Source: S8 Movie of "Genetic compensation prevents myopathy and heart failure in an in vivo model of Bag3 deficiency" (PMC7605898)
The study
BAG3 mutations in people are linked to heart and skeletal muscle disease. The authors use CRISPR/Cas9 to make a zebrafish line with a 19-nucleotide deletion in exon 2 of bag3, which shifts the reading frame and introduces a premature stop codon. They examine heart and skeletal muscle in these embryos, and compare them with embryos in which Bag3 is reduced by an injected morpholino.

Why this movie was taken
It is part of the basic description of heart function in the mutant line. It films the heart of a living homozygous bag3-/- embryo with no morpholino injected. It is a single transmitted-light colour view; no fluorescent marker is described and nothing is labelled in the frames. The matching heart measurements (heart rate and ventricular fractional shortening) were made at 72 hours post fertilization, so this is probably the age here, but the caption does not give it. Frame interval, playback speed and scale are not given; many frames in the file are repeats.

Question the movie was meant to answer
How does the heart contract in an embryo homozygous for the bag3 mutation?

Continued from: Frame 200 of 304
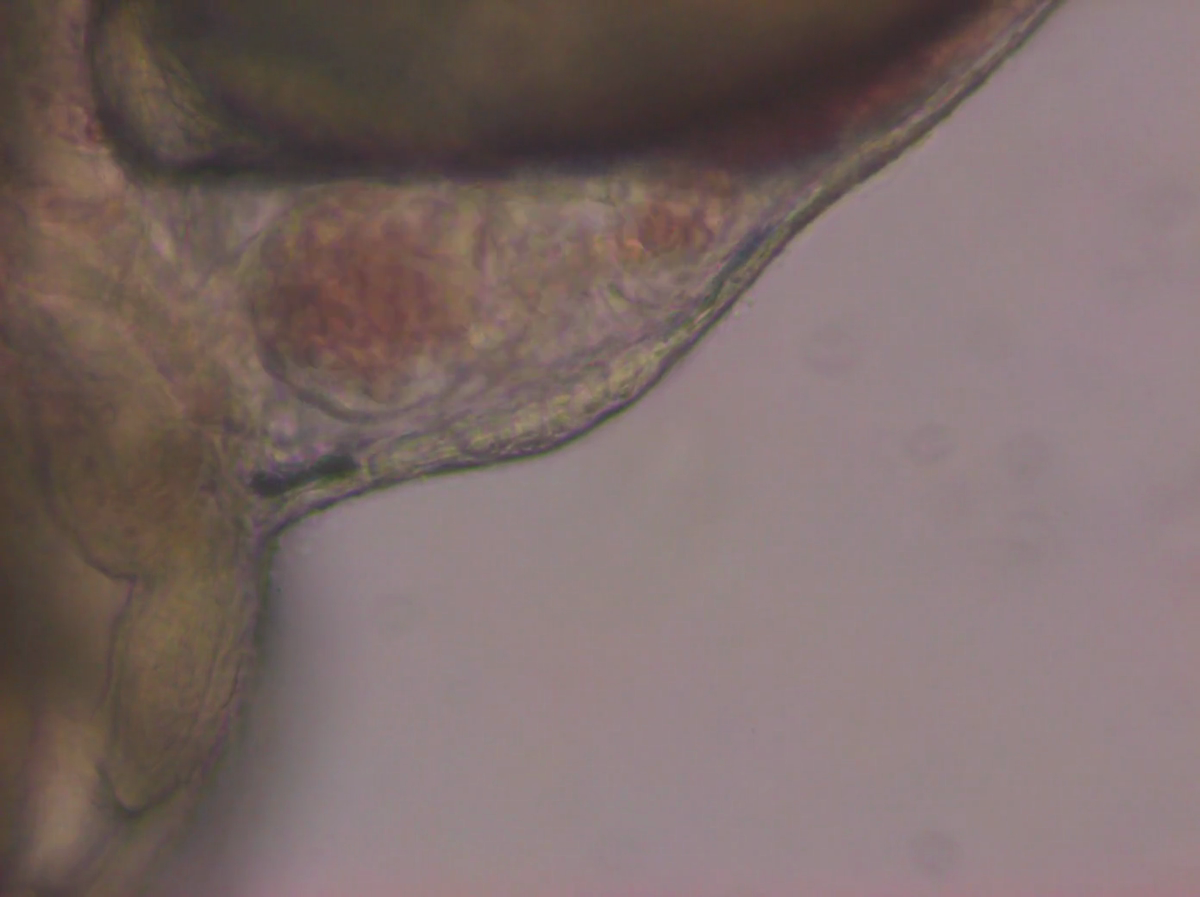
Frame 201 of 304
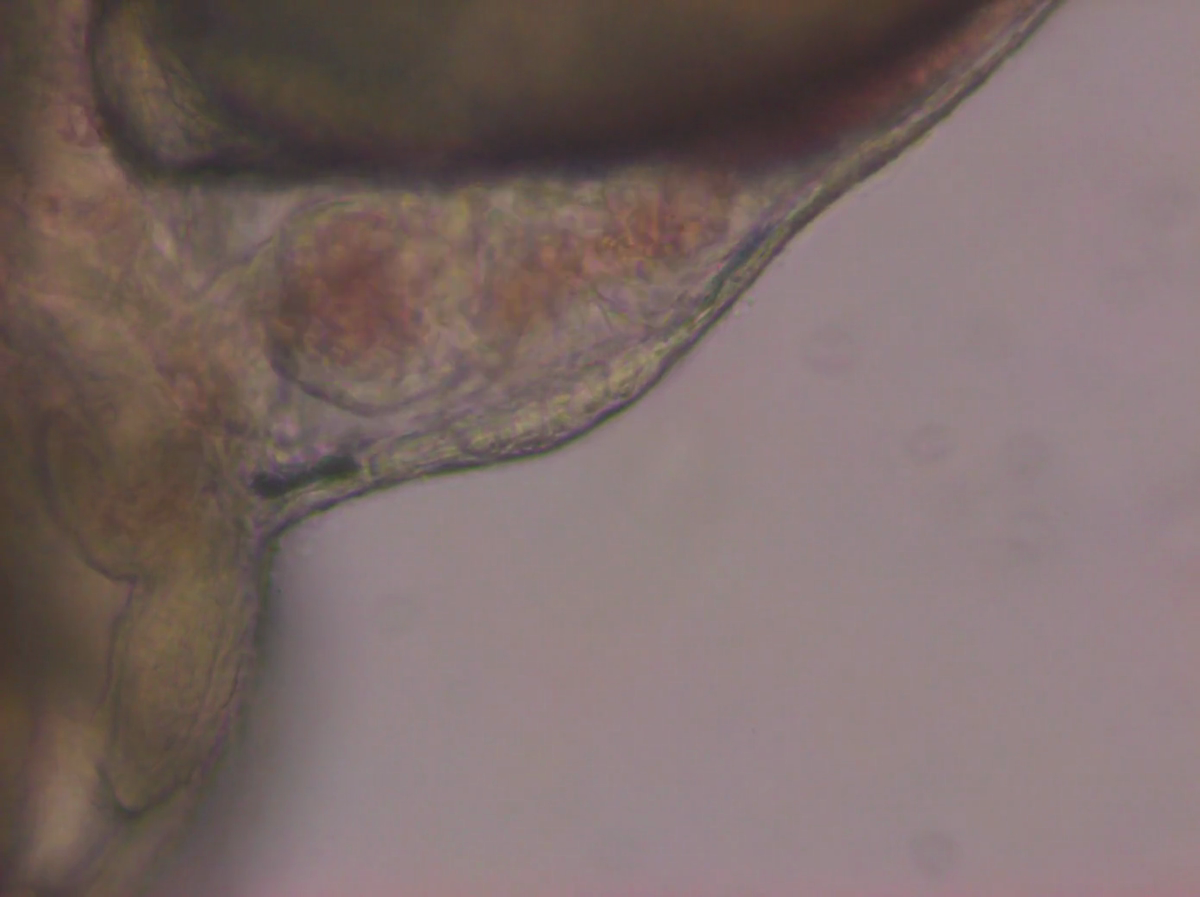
The mutant ventricle begins its next ejection while the relaxing atrium takes in blood, so the beat resumes in the expected order. Ventricular cardiomyocytes shorten and draw the head-side wall toward the canal, the yolk-side wall slightly off the yolk and the ventral wall a little away from the body wall. The whole circumference is therefore contracting, while the blood pool becomes narrower and paler inside a wider clear rim, as expected if the myocardium also thickens inward. Slightly stronger blood tint in the tissue on the head side probably marks ejected blood, though the outflow valve is not resolved.

Red cells now extend from the atrium's venous end toward the canal as a nearly continuous band, with a paler strip still separating them from ventricular blood. This favours venous filling, but a small early leak could be missed between two distinct images.

The same pattern appeared at frame 110, so early ejection looks repeatable without intact bag3. The sudden step also supports frame 200 being a repeated image rather than a pause.

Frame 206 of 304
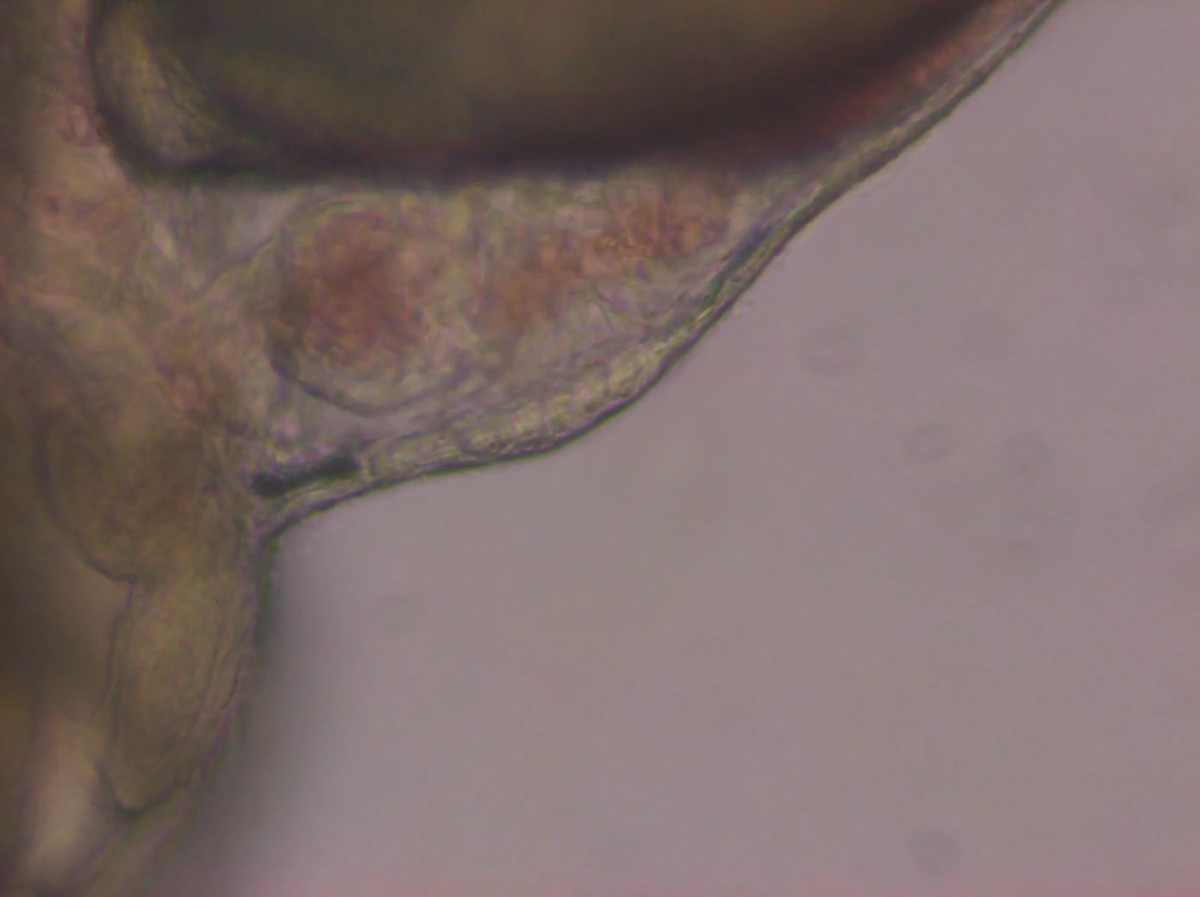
The mutant heart shows no new movement here: the ventricle stays in early ejection, with its blood pool narrowed inside a clear rim of wall, and the atrium stays partly refilled from its venous end. This is very probably a repeated image again. A ventricle whose cardiomyocytes are shortening cannot hold its wall, its blood pool and individual atrial red cells all in place, and even a stalled beat would let venous blood keep drifting in. The stillness is therefore not evidence of arrested contraction, slowed shortening or failed ejection in the bag3 mutant.

Such holds occur in different phases, first with the ventricle full and now during ejection, which fits a recording that samples the beat coarsely better than a heart that stalls at one step. Beat order and the recurrence of phases remain usable, but how fast the ventricle shortens cannot be judged from this stretch.

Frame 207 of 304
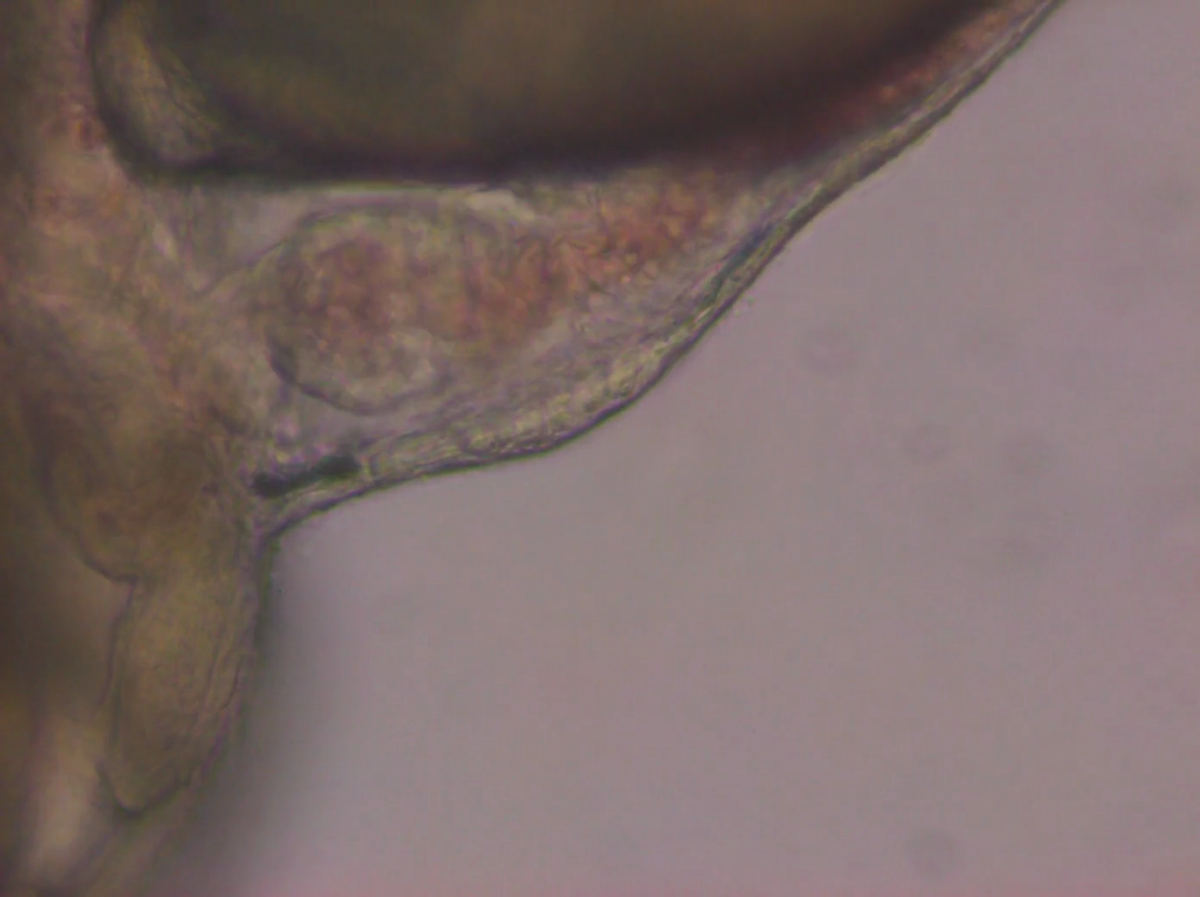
The mutant ventricle moves from early to mid-ejection while the atrium goes on filling. Its cardiomyocytes now draw the yolk-side wall inward, opening a clear space beneath the yolk, and the blood pool becomes paler and patchier. The head-side and ventral outlines hardly shift, so much of the emptying probably comes from the wall thickening inward. The blood tint just head-side of the ventricle also fades, as if an ejected pulse has moved on, though the outflow vessel is not resolved.

The relaxing atrium's red cells now form a denser band reaching the canal, and the pale strip that separated them from ventricular blood is largely lost, as in the previous mid-ejection. Venous filling and overlap of the chambers can explain this. A small leak is also possible, since at about three days zebrafish canal valves are still maturing. Continued ejection directly after the held image supports a repeated image, not a stalled contraction.

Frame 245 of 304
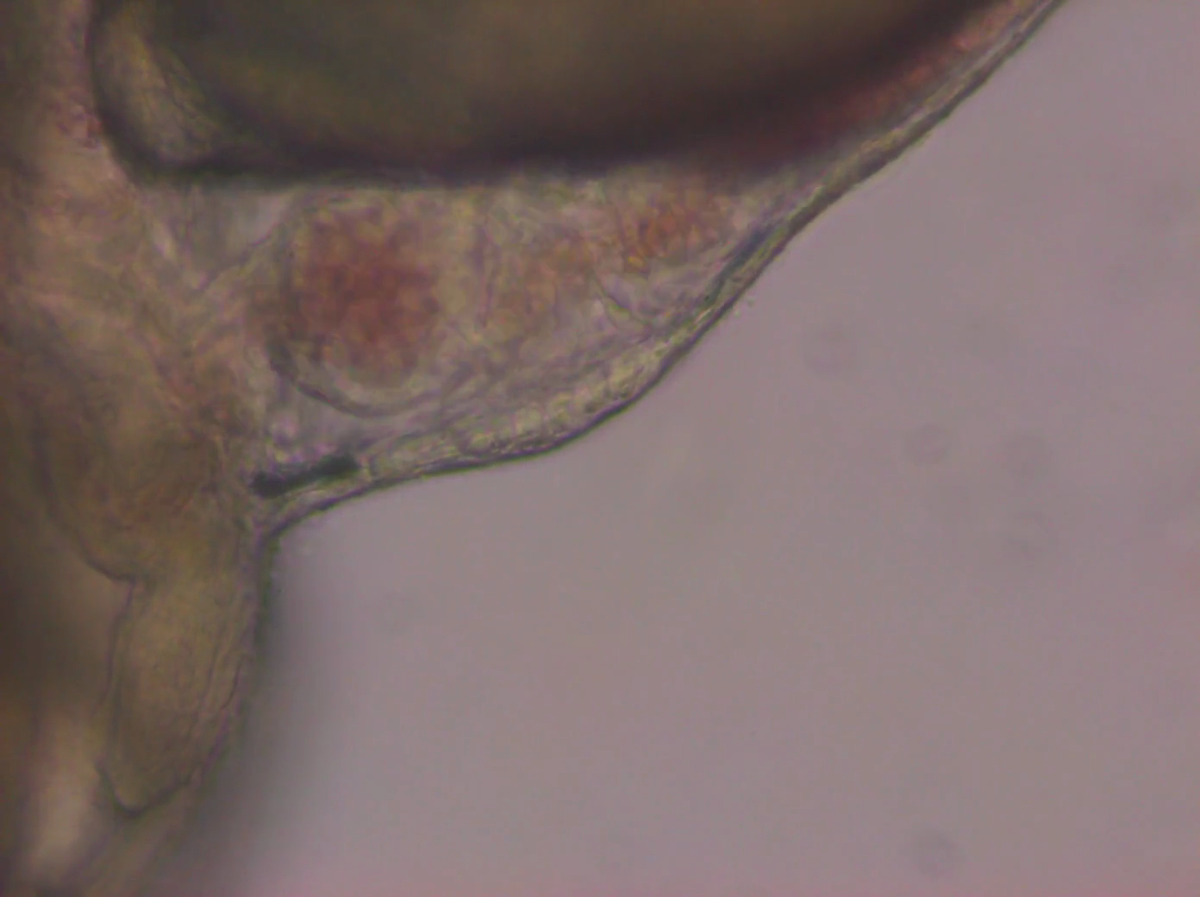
The mutant heart completes a sixth cycle at about the same interval and is back in early ejection. The ventricle first finishes emptying: its blood pool fades to a trace while the relaxing atrium packs with red cells up to the canal. The ventricular wall then slackens into an angular outline, as in the previous beat, so this relaxed shape recurs. Next the atrium clears from its yolk end, squeezes its cells into a dense wedge at the canal and fills the ventricle.

As the ventricle reaches its fullest, a small rounded bolus remains on the atrial side of the canal. Now a pale gap borders the ventricular pool, and a faint group of cells lies near where that bolus was, beyond it fresh cells at the venous end. Blood left behind by atrial contraction could therefore explain the faint group I earlier attributed to venous filling or leak; a small leak remains possible.

Contraction and relaxation thus stay repeatable without intact bag3, although their strength is not measured here.

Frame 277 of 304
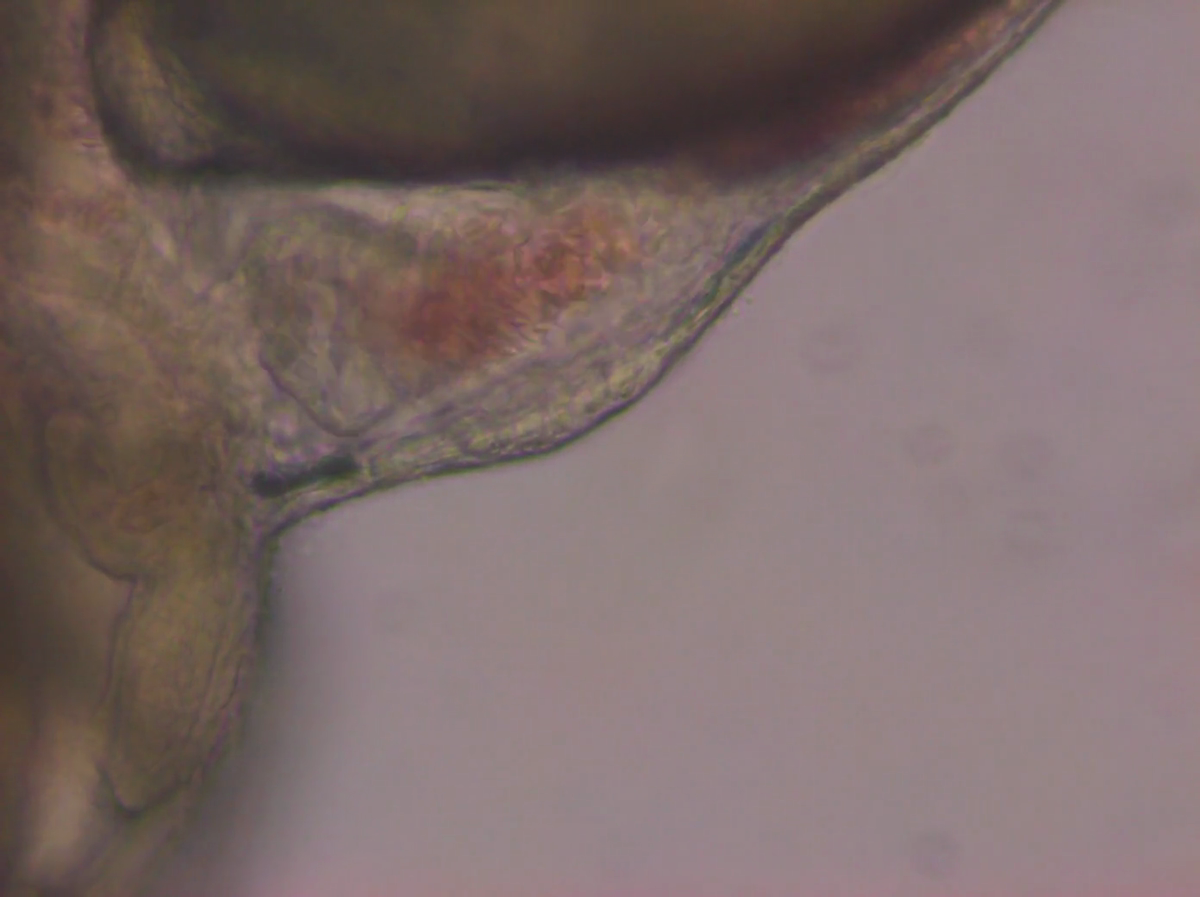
The mutant heart finishes its ventricular ejection and is now early in the next atrial contraction, with the beat order unchanged. As the ventricular cardiomyocytes shorten, the yolk-side wall pulls away from the yolk and the blood core thins to a trace. The tint at the ventricle's head side also fades, consistent with outflow, while the relaxing atrium packs with red cells.

The ventricular wall then loosens into its angular shape and extends toward the ventral body wall before many red cells enter. Relaxation therefore precedes the main filling, probably as calcium is removed and cross-bridges release. Tugging on the canal by the contracting atrium could add to this reshaping.

Atrial cells have now left the yolk end and form a dense mass at the canal, overlapping the ventricle's inlet side, so the bolus may already be starting to cross. The mass has held still since it formed, very probably a repeated image. Relaxation thus recurs without intact bag3, but its rate cannot be judged.

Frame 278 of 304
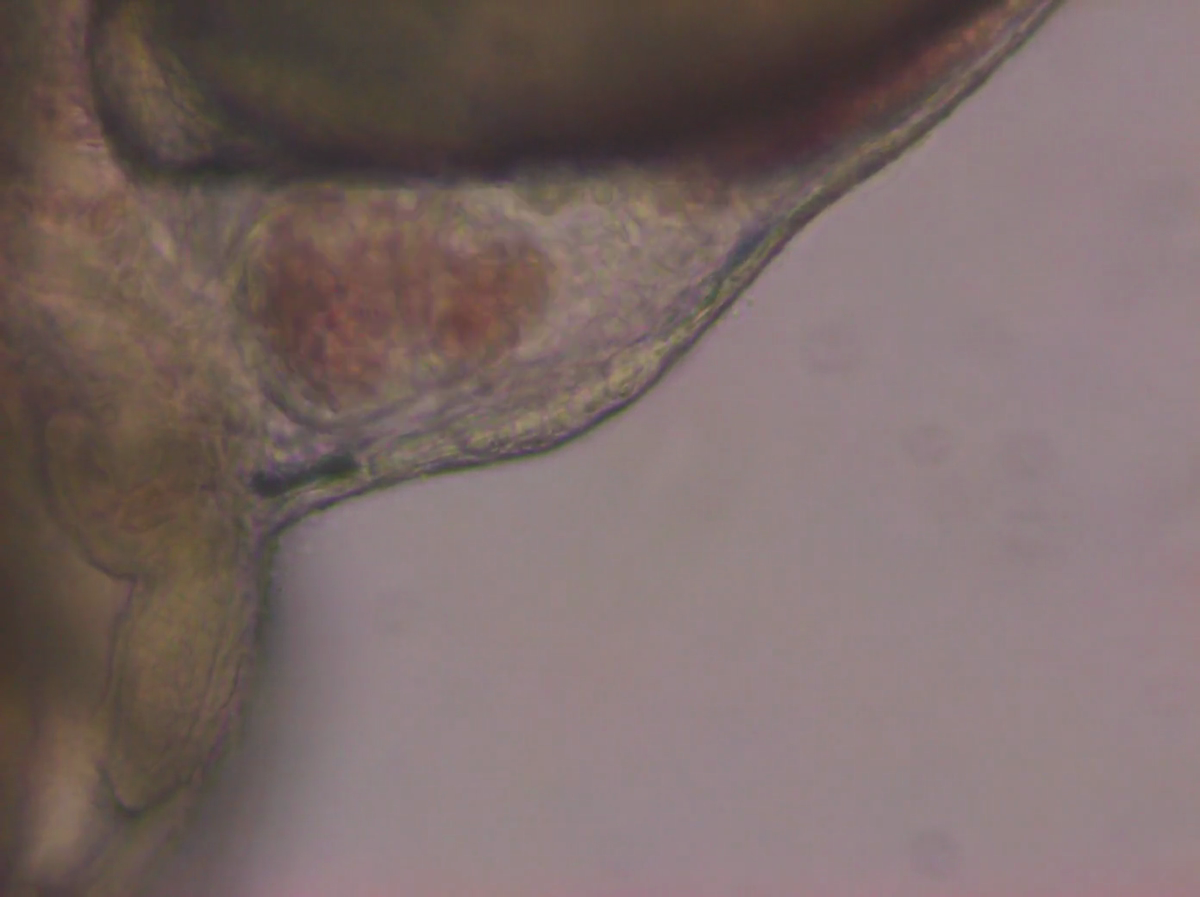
The mutant atrium is finishing its contraction and has pushed most of its blood through the open atrioventricular canal, so the ventricle is now filling for its next beat. The dense mass that sat at the canal has become a broad pool reaching the ventricle's head-side wall, while a smaller rounded bolus remains on the atrial side. Blood looks continuous between the two, as expected while the canal is still open, although overlap of the chambers could add to this.

The relaxed ventricular wall yields to the incoming volume: its slack, angular outline becomes rounded, and it presses back against the yolk, closing the clear space left by ejection. Most of the filling thus again comes with the atrial kick, after the wall has already loosened. The yolk end of the atrium is almost free of red cells, so little blood appears to have gone back toward the veins.

The mutant myocardium therefore still stretches to accept blood without intact bag3, though one step between distinct images cannot give a filling rate.

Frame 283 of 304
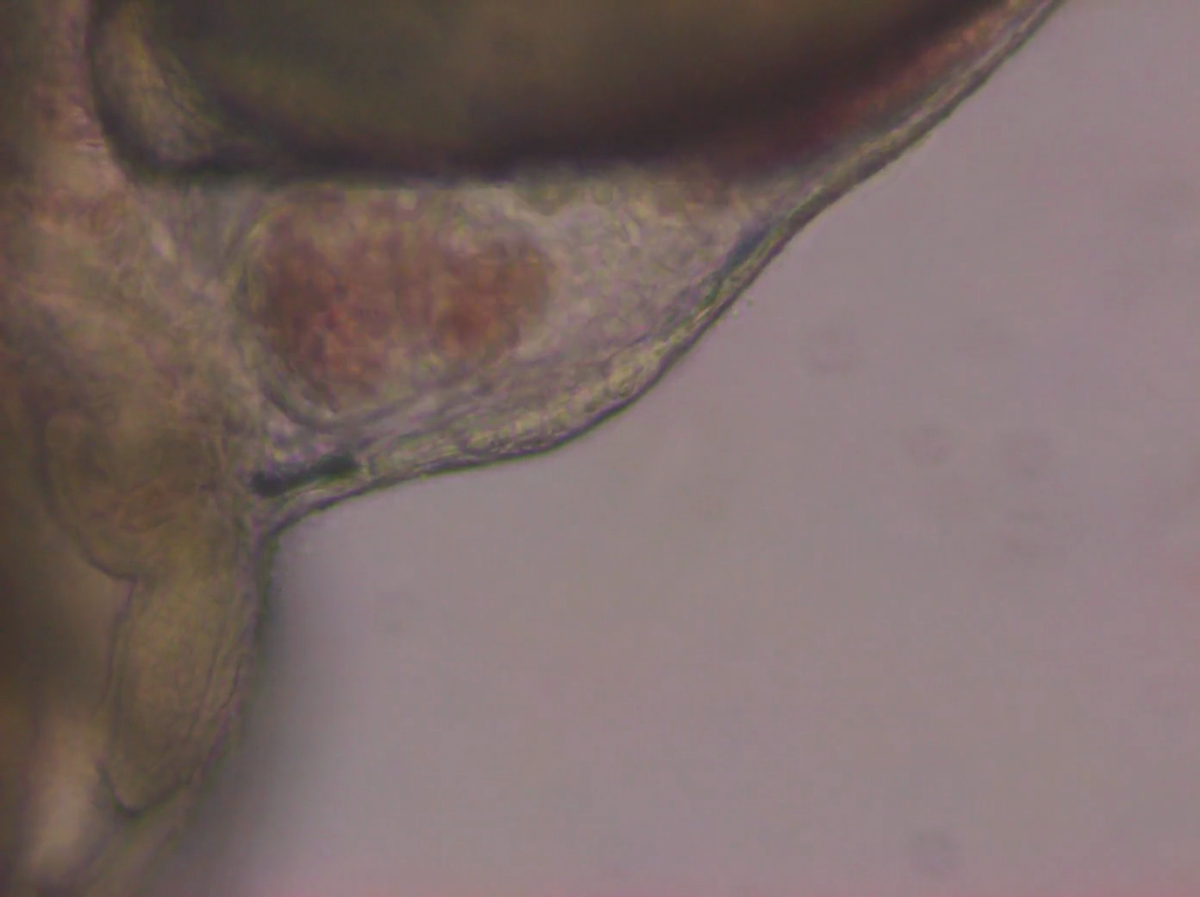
The mutant heart shows no new movement here: the ventricle stays partly filled, the canal still looks open, and the same rounded bolus remains on the atrial side. This is very probably a repeated image. Blood caught midway through the canal cannot stay still while the atrium is squeezing it forward, yet the bolus, the ventricular pool and the wall pressed against the yolk all keep their places. The hold is therefore not evidence of an obstructed canal, a stalled atrial contraction or a ventricle too stiff to accept the rest of its blood.

Holds have now fallen in filling, at full ventricle and in ejection, which again fits coarse sampling better than a heart that sticks at one step. Whether the remaining bolus crosses or stays behind in the atrium can only be read from the next distinct image.

